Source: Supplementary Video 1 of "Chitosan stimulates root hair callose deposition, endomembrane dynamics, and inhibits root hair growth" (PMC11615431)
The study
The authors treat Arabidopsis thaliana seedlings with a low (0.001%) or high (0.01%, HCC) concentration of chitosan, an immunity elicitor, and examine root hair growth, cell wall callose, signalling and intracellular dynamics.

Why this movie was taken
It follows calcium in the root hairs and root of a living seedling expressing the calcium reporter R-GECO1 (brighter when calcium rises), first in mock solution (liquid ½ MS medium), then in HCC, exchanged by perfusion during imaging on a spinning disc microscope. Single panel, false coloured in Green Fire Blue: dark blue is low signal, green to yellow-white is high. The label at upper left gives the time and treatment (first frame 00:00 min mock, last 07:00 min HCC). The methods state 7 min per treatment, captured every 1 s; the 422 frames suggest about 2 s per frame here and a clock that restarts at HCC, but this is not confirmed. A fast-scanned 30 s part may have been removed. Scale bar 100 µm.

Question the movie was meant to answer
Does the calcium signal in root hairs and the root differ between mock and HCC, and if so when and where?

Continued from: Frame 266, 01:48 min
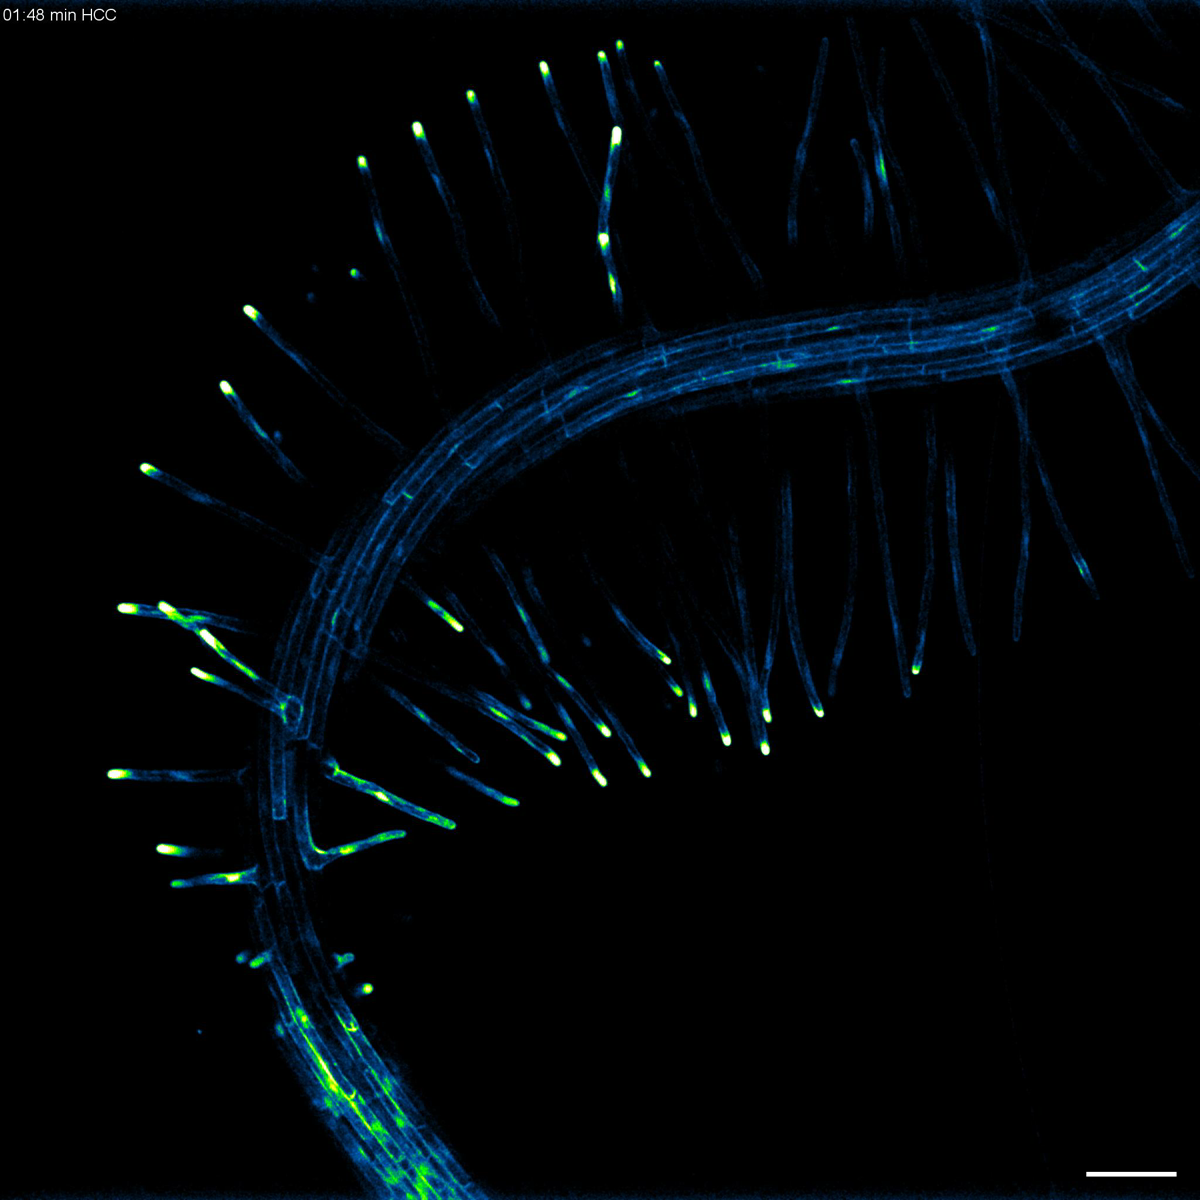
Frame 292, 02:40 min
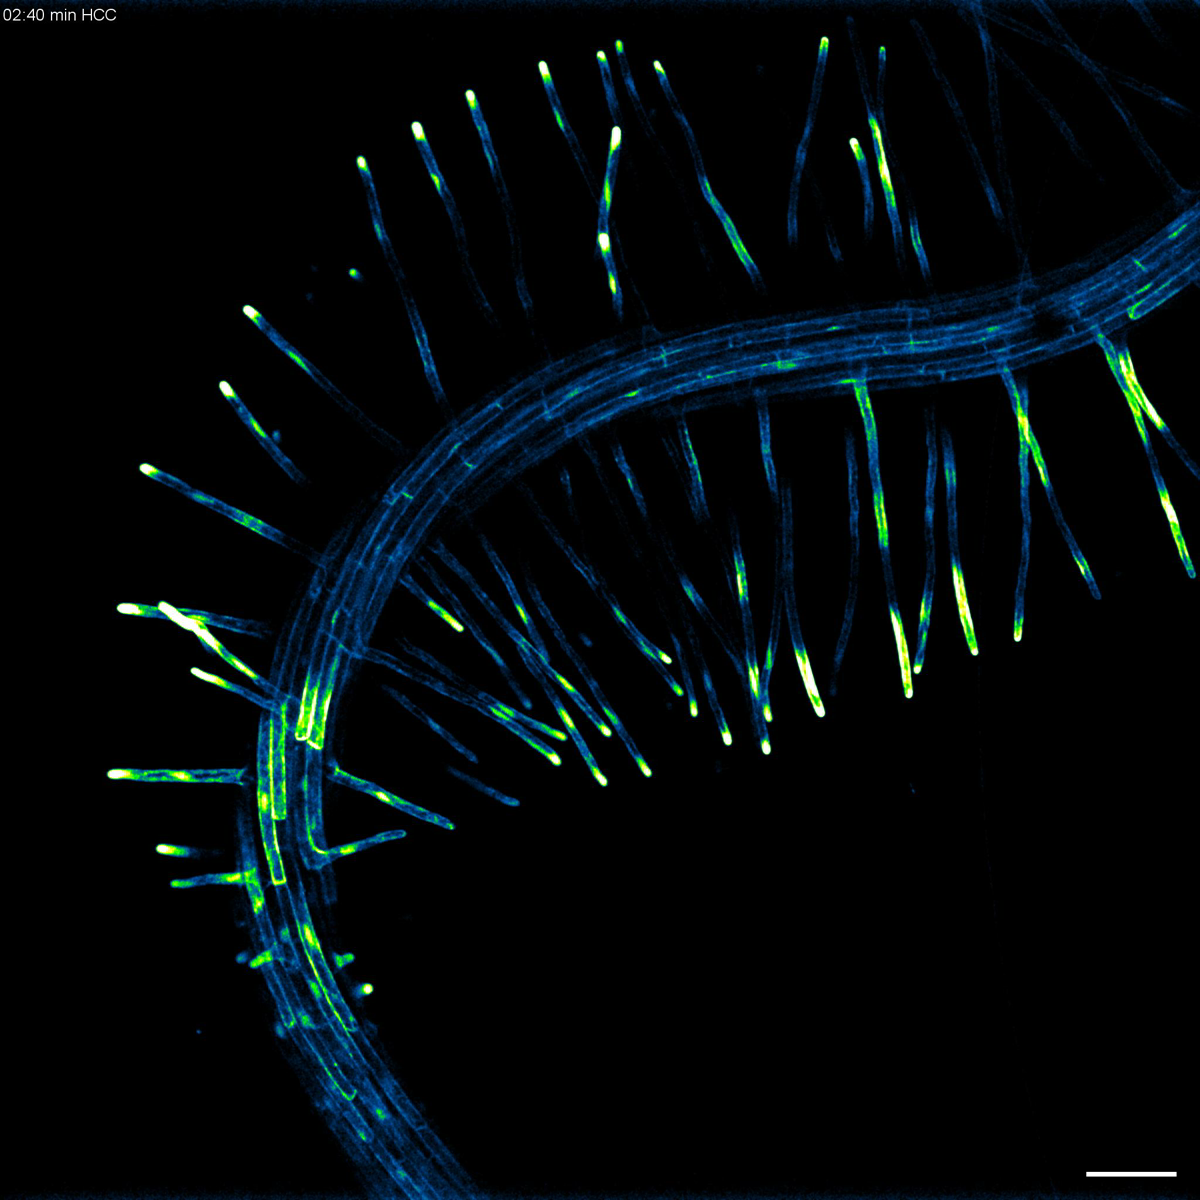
Chitosan's calcium response is now travelling: cells near the root tip recover while cells shootward fire. The rootward zone peaks around 01:35 and has been dimming since about 01:40, so pumps and exchangers are probably clearing calcium there. An epidermal cell among the short hairs, the one that flared alone in mock, is bright by 02:06, peaks around 02:14–02:22 and then declines. The next cell shootward lights first at its rootward end and fills shootward at roughly 2 µm/s, with a neighbour joining by 02:32. This suggests local calcium release or entry relayed within and between cells.

The long, previously quiet hairs respond too, often from both ends: in several, one front starts at the base or upper shank and another at or near the tip, and they converge along the shank. Basal signal is up by about 01:50 in the two most shootward inner hairs, and others follow by 02:40 in no regular order along the root. This argues against one simple wave and suggests that each hair can start its own response at more than one site. The mature root body stays near or below its mock level. Hair tips, their caps held bright, no longer advance.

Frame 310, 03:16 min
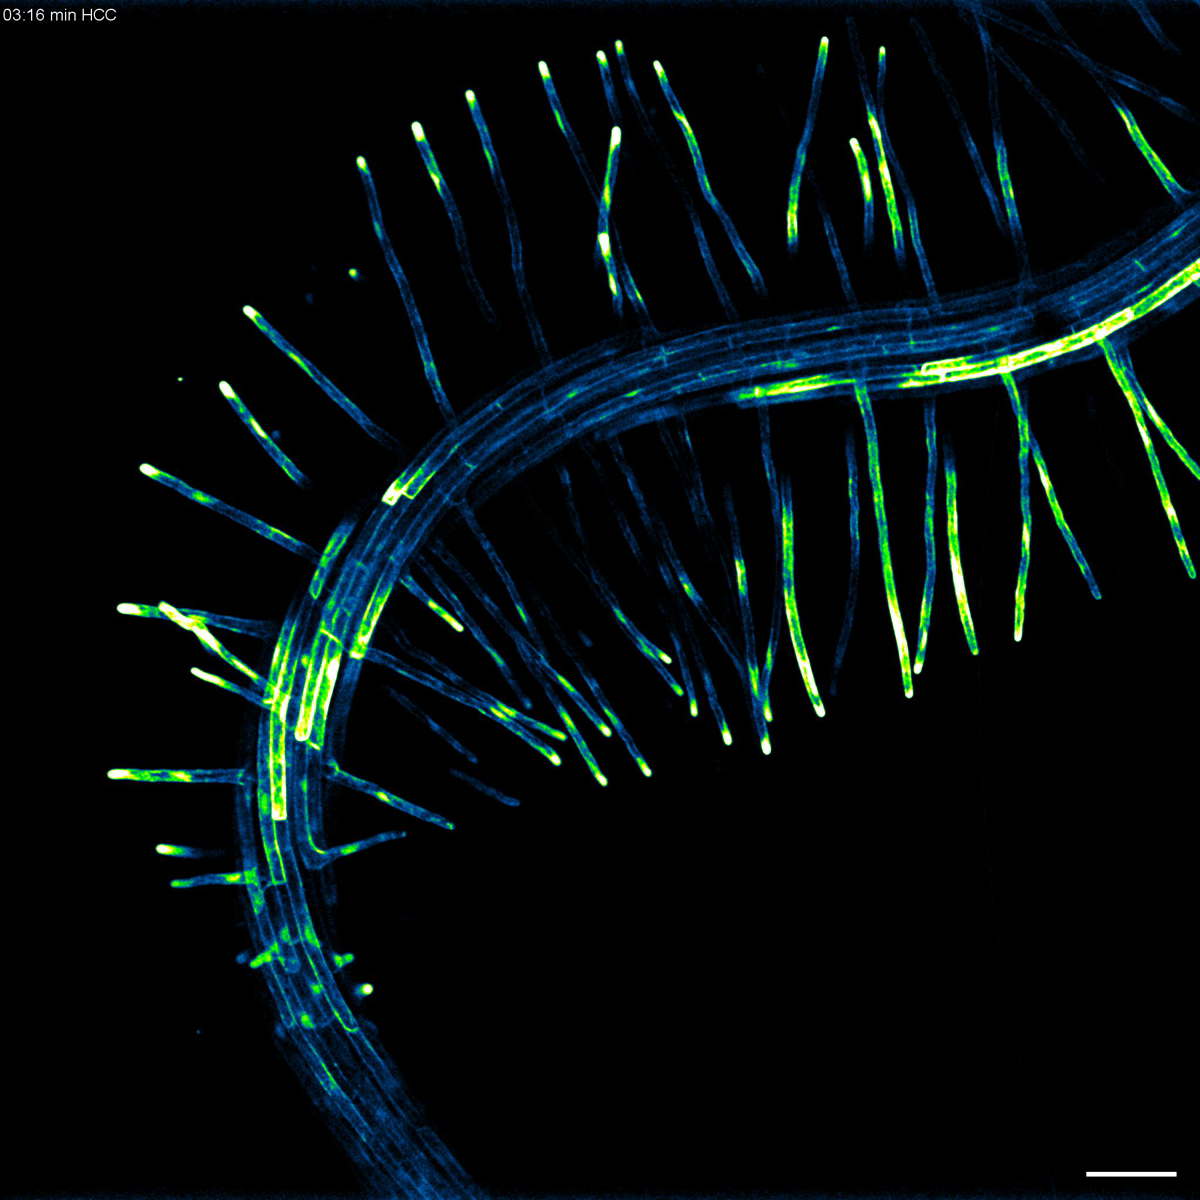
The mature root, quiet until now, joins the chitosan response on its inner side. R-GECO1 rises at the rootward end of the most shootward responding cell and fills it shootward by 02:58. A second cell, farther rootward, fires from about 02:48 at the base of its own hair, whose shank was already bright; signal runs to the cell's rootward end by 02:54 and shootward by 03:10. Hair calcium therefore probably triggered this cell body. A third cell, farther rootward again, follows by 03:06 and spreads in both directions. Recruitment along the root can thus be a series of separate starts rather than a relay from each shootward neighbour.

Among the young hairs, the front advances shootward at about 3–4 µm/s, but a patch lights well ahead of it at about 03:06 with dim cells between, again favouring multiple initiation sites. Cells nearest the root tip stay low, whereas the epidermal cell that peaked near 02:20 dips and rises again from about 02:58, so some cells fire twice. Hairs intensify too: in one older outer hair, signal spreads from both base and tip while the tip cap persists, and several inner hairs brighten along the shank. Calcium is therefore no longer confined to growing tips.

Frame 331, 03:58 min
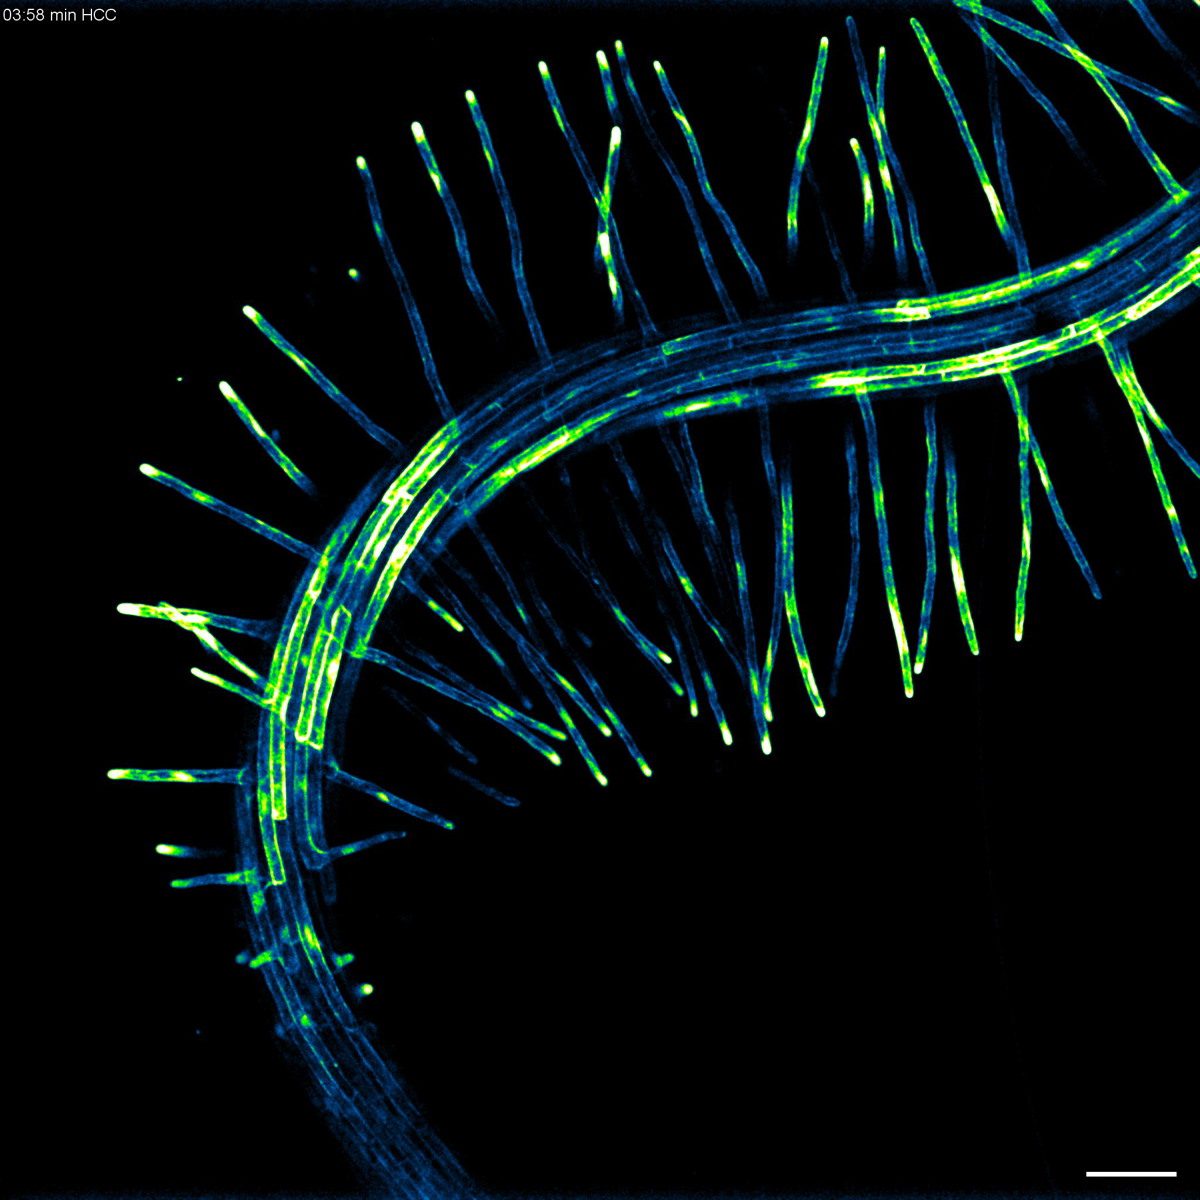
The calcium response on the inner side of the root becomes nearly continuous as separately started patches close the quiet gap. In the mature root, R-GECO1 signal in the third responding cell extends rootward at about 5 µm/s until 03:30. A stretch farther rootward, in the bend, then lights on its own from about 03:26 and is bright by 03:46, while the cells between stay dim. The young-hair zone moves shootward at a few µm/s, its leading patch spreading with it, and the active stretches nearly join by 03:58. Such gaps support separate starting sites over one rootward wave; cell-to-cell relay could still fill the cells between.

Clearance differs between cells. The zone near the root tip and parts of the mature inner edge dim, probably through pumps and exchangers, but many cells among the short hairs hold their signal or have risen again.

The outer mature root now joins. One epidermal cell brightens faintly at 03:30, is strong at its rootward end by 03:38, and signal then spreads shootward along the file. A nearby hair's basal shank lights at about the same time, so which fired first is unclear. Nearer the young hairs, another outer cell also fills shootward from its rootward end.

Many hairs keep bright tips, while several inner shanks start to fade.

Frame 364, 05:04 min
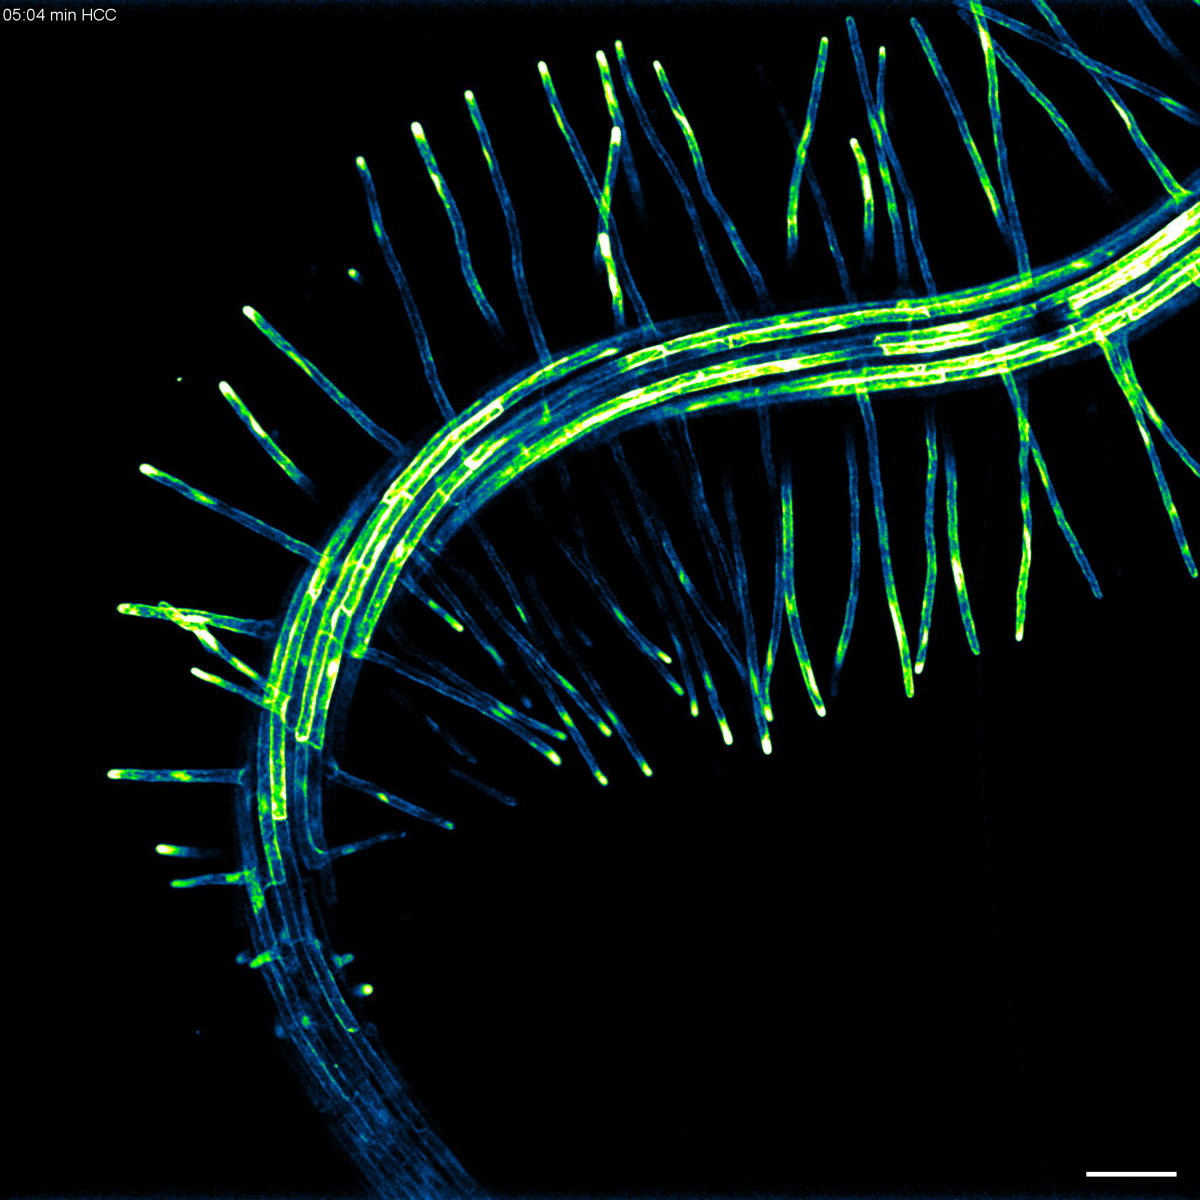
The calcium response now reaches much of the mature root, and the quiet central files finally join. On the outer side, R-GECO1 signal appears near both ends of a long stretch of epidermis, probably one cell or two abutting cells, and fills it by about 04:20. Cells rootward of it light by 04:42, largely closing the gap to the young-hair zone. On the inner side, newly recruited cells again light at their rootward ends.

A central cell, faint at 04:30 and bright by 04:42, fills shootward, and more shootward central cells follow strongly. Those files were therefore responding late rather than simply out of focus, although some still stay dim. Since the new solution probably bathed the whole root early in treatment, slow arrival at the surface is a weak explanation; neighbouring files may pass on the signal, or these cells may need longer exposure.

Earlier-fired cells dim, most clearly among the youngest hairs, so clearance continues. Many hairs keep bright apices, yet their tips still do not advance, where in mock they would have gained up to about 1 µm in this time.

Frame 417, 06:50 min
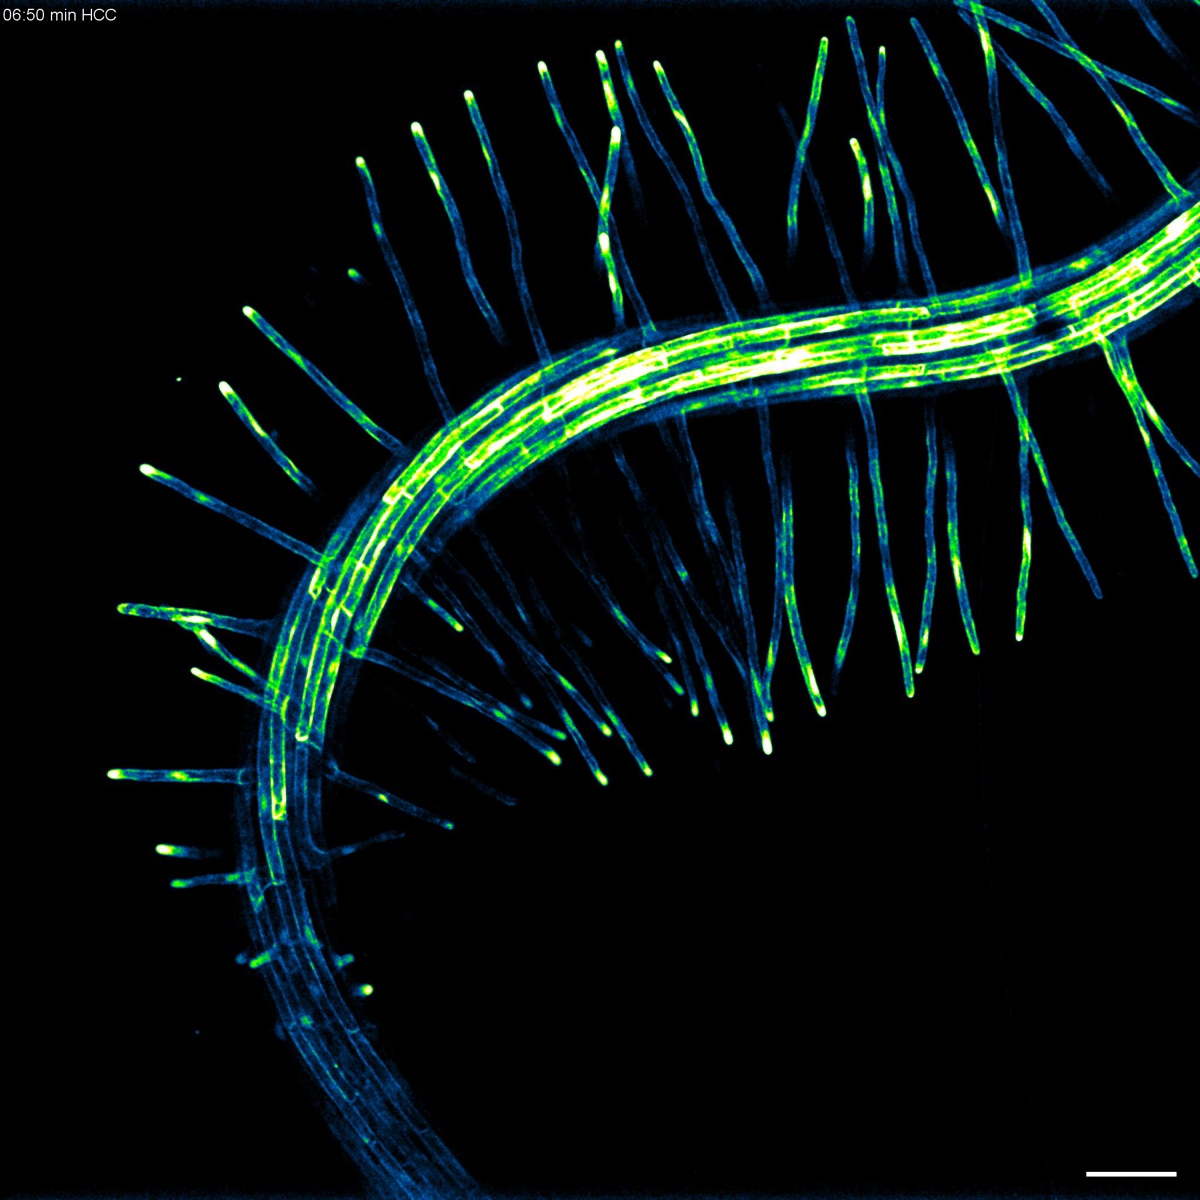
Late in chitosan treatment, the mature root holds its calcium high while the last quiet central cells join. In the bend, one central cell begins to fill by 05:22 and is bright by 05:58; another shows raised margins near both ends by 06:14 and is intense through most of its length by 06:50. Neighbouring cells that fired earlier fade only partly, so calcium entry there probably outlasts or balances clearance. The zone of youngest hairs is far below its peak, without a visible second wave, but remains somewhat above its mock level.

Growth stays arrested: most hair tips shift by less than 0.5 µm over 106 s, against 1–2 µm in mock. Most bright caps are steady and no longer pulse, although a very young hair still fluctuates. Some caps reach the top of the display range, which could hide small pulses there, but unsaturated caps are steady too.

Bright patches in several shanks keep their places, but they sat there in mock as well, so they are probably nuclei or dense cytoplasm. Fainter streaks that slid along some growing hairs in mock are now nearly static, which suggests slowed streaming, perhaps because high calcium inhibits myosin-driven transport, as known in other plant cells. Whether this leads to recovery, lasting arrest or injury remains open.

